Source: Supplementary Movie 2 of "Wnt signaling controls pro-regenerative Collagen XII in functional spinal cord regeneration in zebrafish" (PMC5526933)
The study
The authors cut the spinal cord of anaesthetised zebrafish larvae at 3 days post-fertilisation, at the level of the anal pore, and study axon re-growth, the cells and extracellular matrix of the lesion site, and the role of Wnt/β-catenin signalling.

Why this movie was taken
It is part of the basic description of the lesion site, before any pathway is manipulated. A live, lesioned double-transgenic larva was mounted in agarose and imaged by time-lapse. Xla.Tubb:DsRed (red) labels neurons and their processes; gfap:GFP (green) labels astroglia-like cells and their processes. Three stacked panels show the same field: red alone (top), green alone (middle), merged (bottom; overlap looks yellow). Lateral view: dorsal is up, rostral is left. The clock gives time after the lesion (hh:mm), from 08:00 to 20:50, about 10 min per frame (worked out from the clock and frame count). Images were denoised with software. No scale bar is visible in the frames seen; the exact lesion method (incision or stab) is not stated for this movie.

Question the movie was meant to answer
How do neuronal and glial processes behave at the lesion site over time, and how are they positioned relative to each other?

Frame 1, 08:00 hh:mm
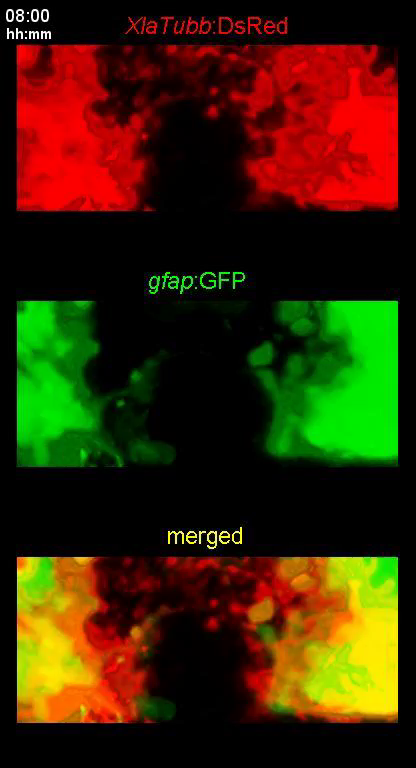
The larval spinal cord is a tube of neurons and their long axons, built around ependymo-radial glia that line the central canal, span the cord wall and serve as progenitors. Xla.Tubb:DsRed labels the neurons and their processes, and gfap:GFP the glia. Axons normally carry signals between brain and trunk without interruption; cutting them isolates the caudal cord, and the severed segments degenerate. Unlike mammals, zebrafish larvae can regrow axons across such a lesion. The movie asks whether axons and glial processes cross together, or whether one leads and could guide the other.

At 8 h the cord is still disconnected. Rostral and caudal stumps, dense with both labels, face each other across a core containing almost no labelled neurites or glia; unlabelled cells or matrix could still fill it. Dorsally, neuronal label spans the gap only as scattered dots and clumps, probably fragments of degenerating axons, although short neurite pieces or peripheral sensory axons are possible. GFP is nearly absent there. Glia at the stump margins look disrupted: a few rounded cells sit at the caudal edge, and thin, faint processes fringe the rostral one. Overlap within the bright stumps may reflect saturation and superimposed depths, so it does not show co-expression.

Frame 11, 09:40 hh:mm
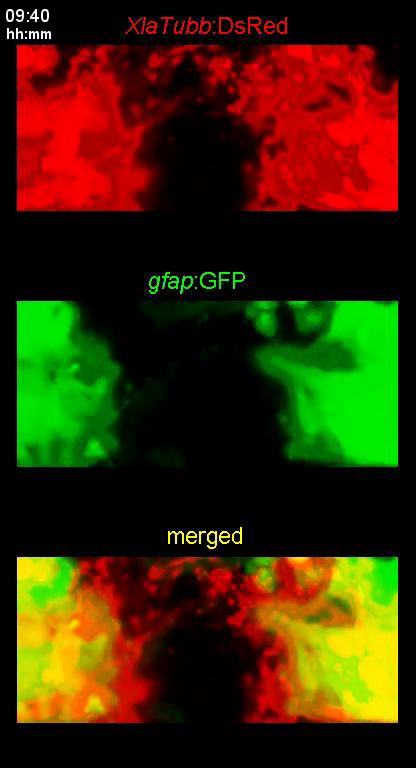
Neurons at the rostral stump may be starting to send axons toward the lesion, but the evidence is still weak and the glia are not clearly behind them. The DsRed margin there is pointed from 08:50 to 09:10, then becomes smooth in one step at 09:20, probably because a different depth comes into view. By 09:40 a thin, faint DsRed process slants dorsally along the edge of the still-empty core. It could be a regrowing neurite or a strand of older axon, and no growth cone is resolved. A dim GFP patch with one brighter dot lies at its base, so weak glial processes could accompany its start; none is seen along the rest of it.

The rostral glial fringe fades abruptly between 08:20 and 08:30, when the whole glial view changes on both sides of the gap, so this does not show retraction. Its remnant is the dim patch. Caudal glia settle into a broad wedge pointing toward the gap, while the rounded cells beside it change shape and position, so these cells are remodelling. Dorsally, the DsRed dots keep rearranging, as expected for debris being moved or cleared, and the stumps remain unbridged.

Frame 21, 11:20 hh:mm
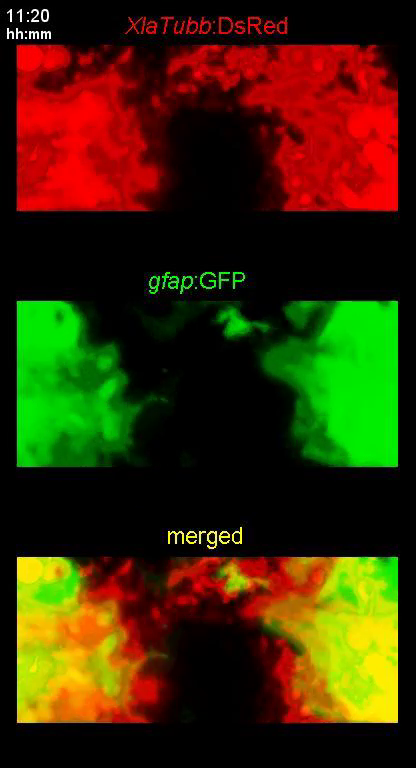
A compact gfap:GFP-bright cell or cell fragment has entered the dorsal lesion. It appears at the dorsal margin by 10:30 to 10:40, next to the rounded cells of the caudal stump, then shifts deeper and changes from a wedge to an irregular, branched shape by 11:20. Its starting place suggests a glial cell from that group, but it could also be a phagocyte carrying GFP debris: in similar larval lesions, macrophages ingest neuronal material and carry it away (PMC6220182). Around it, neuronal label fills in the roof of the core, with a few elongated strands among the dots, probably mixing neurites and debris.

The rostral glia extend a thin, beaded process into the neuronal margin at 11:00 to 11:20, through the dim GFP patch that has lain there since the start. The glial picture at 10:00 does not fit between its neighbours and nearly repeats that of 08:20, so it looks out of sequence and says nothing about glia at 10:00. The slanting DsRed process does not persist, weakening the case for axons leading. Ventrally, the core stays unbridged.

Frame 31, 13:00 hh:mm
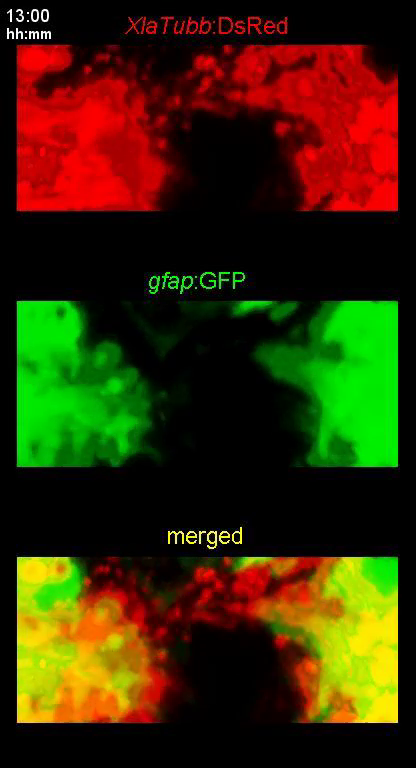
Rostral neurons have begun to push a short process into the core, and a thin neuronal link runs along its roof. From 12:00 a small, faint DsRed spike points from the ventral part of the rostral margin into the core. It stays in the same place through 13:00 without lengthening much and with almost no GFP over it, so it is probably an early neurite or small bundle that has paused. From 11:40 a faint DsRed strand also runs along the core's dorsal edge, from the tip of the caudal glial wedge toward the rostral debris. It too has no matching GFP strand, though aligned debris could look similar and its direction of growth is unclear.

The rostral glia creep toward the neuronal margin, narrowing the rim where DsRed dominates, and short processes fringe their ventral edge. Their earlier thin process is reduced to a dot. The caudal wedge barely moves at the roof, but deeper down the caudal stump draws back, so the core widens on that side.

The dorsal GFP-bright body rounds up, lies against a dimmer lobe from 11:50, then elongates along the dorsal margin and is only partly in view by 13:00. Its rapid reshaping favours a motile cell over a stable glial bridge, but does not identify it. DsRed debris nearby stays beaded, consistent with fragmentation.

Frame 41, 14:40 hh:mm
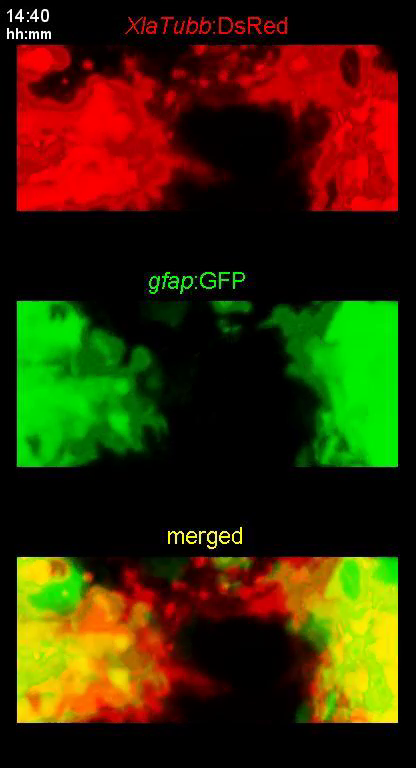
The rostral neurons now lengthen their process into the empty core, without a glial strand ahead of it. The small ventral DsRed spike that had been nearly still since 12:00, marked by the authors' arrow at 13:50, starts to grow from about 14:00 and tapers caudally by 14:20 to 14:40, reaching roughly a third of the way across. Its path lacks detectable GFP. This is probably regrowing axons, perhaps a small bundle, and supports axons leading, though unlabelled cells or matrix could support them. Caudal neurons may respond too: a short DsRed spur faces the rostral one from the caudal stump at 13:20 to 13:40, but it overlaps dim GFP there and does not lengthen. The tip has not reached the caudal stump.

The rostral glia advance more modestly, with short, changing processes at their edge, and dim GFP persists just dorsal to where the neuronal process leaves. The caudal glial wedge loses its point and becomes a more dorsal, irregular projection, leaving DsRed-only material along the roof; that neuronal label therefore does not depend on continuous glial contact.

The GFP-bright body leaves the margin view around 14:00, and thin or branched GFP pieces cross the dorsal debris from 13:50 to 14:20 before a compact body is seen again. They may be one motile cell or several pieces; its identity remains open.

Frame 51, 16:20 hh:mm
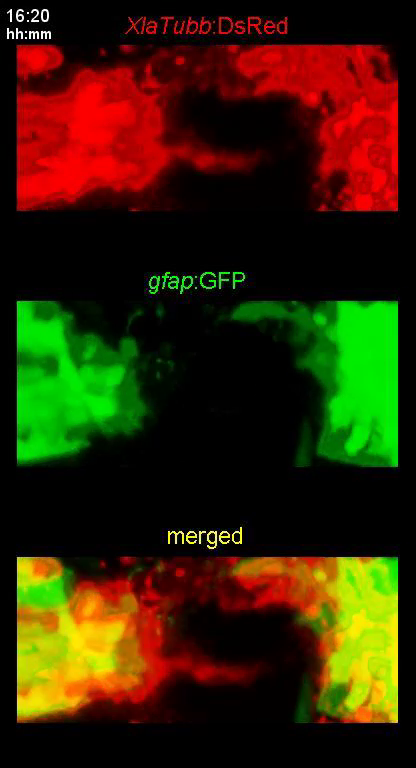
The rostral neurons now drive their process well into the core, and no labelled glia accompany it. The DsRed process gains most between 14:50 and 15:10, then its tip stands nearly still until about 15:50 while the shaft brightens, and it creeps forward again by 16:10. This is consistent with more axons joining a pioneer bundle behind a paused tip, though a focal change could also brighten it. By 16:20 it spans over half the gap. GFP stays undetectable along its path, even at the arrowed tip, and the rostral glial edge draws back slightly behind the DsRed rim. Axons therefore need no visible glial strand ahead of them here, although unlabelled cells or matrix could supply the substrate. The tip still falls short of the caudal stump.

The caudal glia behave differently: their dorsal projection lengthens rostrally along the roof, overlapping neuronal label already there. Beside the rostral stump, a thin GFP strand appears by 15:30 and lasts to 16:10, then is reduced to a short dorsal piece and dots by 16:20, so it is a transient process or debris, not a bridge. Dorsal DsRed debris also thins, probably through clearance. From about 15:40 the ventral border of the rostral cord rises into view, carrying its internal pattern with it, so the stump itself is shifting dorsally.

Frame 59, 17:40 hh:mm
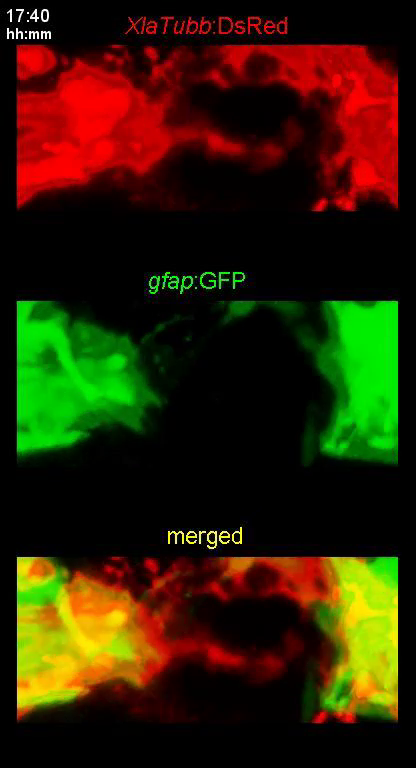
The rostral neurons have almost bridged the core, still without a clear glial strand along their path. Their DsRed process keeps lengthening through 17:00. From 16:30 a faint, separate DsRed spot lies between its tip and the caudal stump; it brightens by 17:00, and by 17:30 to 17:40 faint label joins it to the process, giving the far end a dorsal bend. The spot could be a dim, out-of-focus part of the same bundle or neurites from the caudal side, so contact with the stump is not proven. If axons do reach it, they could later restore connections there. GFP over the shaft is at most an intermittent trace, about one-hundredth of the DsRed level, which could be leakage between channels.

Glia at the rostral stump advance at the bundle's base, developing pointed processes by 17:00 to 17:10 that trail well behind its tip. Along the roof, the caudal glial projection shifts dorsally, while a thin GFP strand forms beside the rostral stump by 17:20 and lengthens to 17:40 over DsRed material already present. A rounded DsRed-free space also develops there, perhaps occupied by an unlabelled cell. Rostrally, DsRed beads become prominent again, so the earlier thinning was not sustained clearance.

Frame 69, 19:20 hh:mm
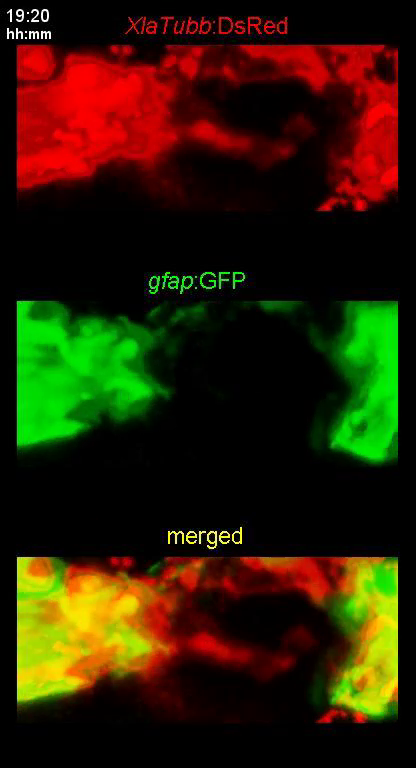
The rostral neurons keep a process spanning most of the core, while glia briefly span the roof instead. Faint label joins the distal DsRed patch to the process through 19:00, so the patch was probably part of the same bundle, though neurites from the caudal side remain possible. The far end gains little ground near the space arrowed at 18:30, and by 19:10 to 19:20 a darker notch sets its bulb off from the shaft. The axons may be pausing to explore, or focus may hide the link. The caudal neuronal margin also recedes, so the remaining dark gap does not close and contact is not shown.

GFP along the bundle is no more than a trace. Rostral glia extend a pointed process to its base from about 18:30, following the axons rather than leading them.

Along the roof, the GFP strand lengthens by 17:50 until it meets the caudal glial projection, a thin and dim but continuous glial link over DsRed material that was there first. It turns patchy at 18:10, forms an arc again by 18:40 to 19:00, and is fragmentary at 19:20, so it is unstable. It could be processes from both stumps or glial fragments lined up along neurites. The caudal projection then loses most of its length.

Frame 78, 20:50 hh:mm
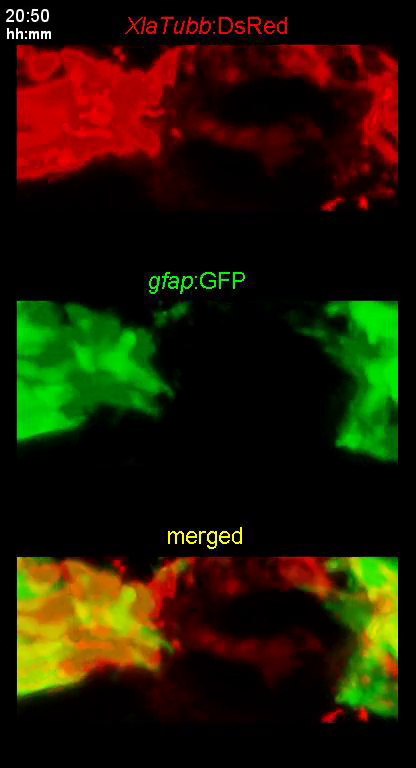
The rostral axons seem to fan out near the far side of the lesion rather than extend as one tip, and still no labelled glia accompany them. The distal DsRed bundle broadens: a ventral spur forms by 20:00 and is clear by 20:10, and the dorsal bulb, almost separate from the shaft at 19:30 to 19:40, opens into a small loop joined to it by 20:30 to 20:40. This probably reflects axons separating or branching as they explore. Only faint, patchy DsRed lies in the arrowed space before the caudal stump, whose neuronal margin recedes further, so near-contact is plausible but a functional connection is not shown.

The shaft holds its brightness to 19:50, then dims in steps. Both labels also dim in the rostral stump late on, and their brightness jumps from one time to the next, so a focal or brightness change is likelier than axon loss.

Rostral glia extend a ventral process from 19:40 to 20:20, then shorten it. They also broaden along the rostral part of the roof to 20:20, facing the caudal glia across an unlabelled space, and shrink to pieces by 20:50. Over the recording, axons cross most of the core ahead of detectable glial processes, arguing against a required gfap:GFP-positive bridge there; unlabelled cells or matrix could provide the substrate.

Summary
The larval spinal cord carries signals along axons, and ependymo-radial glia span its wall. The cut interrupts both; zebrafish larvae can regrow axons across such a gap. At 08:00 the stumps face a core without detectable neurites or glia, roofed by DsRed fragments that are probably axon debris. At first the stumps mainly remodel: glia change shape, a GFP-bright body moves through the dorsal debris (from 10:30 to 10:40), and a faint neuronal strand recurs along the roof. At 12:00 rostral neurons put a small spike into the core. It stays nearly still until about 14:00, then lengthens, pauses from 15:10 to 15:50, lengthens again, and is joined by faint label to a distal DsRed patch by 17:30 to 17:40. Its end then gains little ground and broadens from 20:00, as if axons were separating near the caudal stump. Rostral glia extend short, changing processes at its base. No glial bridge forms in the core, but along the roof a thin, dim GFP strand links the two stumps around 17:50 to 18:20 and then breaks up. The stumps also shift, the rostral one dorsally and the caudal neuronal margin away from the gap. Late dimming affects both labels, so it does not establish axon loss.

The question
Largely answered for the core. Neuronal processes cross most of it with no more than a trace of GFP along their path, while rostral glial processes trail at their base. The clearest frames are 14:40 (process entering the core), 17:40 (almost spanning it, glia well behind) and 18:30 to 19:00 (process spanning most of the core, no glial strand in it). This argues against a required gfap:GFP-positive bridge there. Glial bridges that axons can cross are described in injured larvae (PMC9489991); here the brief roof strand comes after the axons are well into the core and lies on neuronal material already present. The paper's companion movie, a dorsal view with her4.3:EGFP glia, also shows neuronal processes in the gap without EGFP at their arrowed tips, so the pattern is not peculiar to this larva. Dim glia, persistent beside the rostral margin, could still influence where axons start, and unlabelled cells such as fibroblasts, known to enter such lesions (PMC6220182), or matrix could guide them. Contact with the caudal stump is not shown and individual axons are not resolved. The first glial images are unreliable in time: 08:00 and 08:10 are the same picture, and that of 10:00 looks out of sequence.

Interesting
First, a GFP-bright body reshapes in the dorsal debris (10:40 to about 13:40), with GFP pieces and a similar body to 14:40. It starts beside rounded cells at the caudal stump, and could be a migrating or dying glial cell or a phagocyte carrying glial debris. Motility is fairly convincing; identity is not. Imaging gfap:GFP with a macrophage or microglia reporter would separate these.

Second, the axon bundle grows in bouts, waiting about two hours as a small spike, then broadens before the caudal stump. This could mean pausing and branching at a change in substrate or cues, or a target that is moving away. Confidence is moderate, because focus also shifts. Sparse axon labelling with volumetric imaging and a matrix reporter would test it.

Third, the stumps behave asymmetrically: the long neuronal process arises rostrally, while the caudal stump shows only a short DsRed spur (13:20 to 13:40) and its glia lose their projection. Descending axons may regrow more readily, or caudal neurites may lie out of focus. Confidence is low from one larva, and movement of the stumps affects their margins. Photoconverting neurons on one side, in several larvae, would reveal each side's contribution.

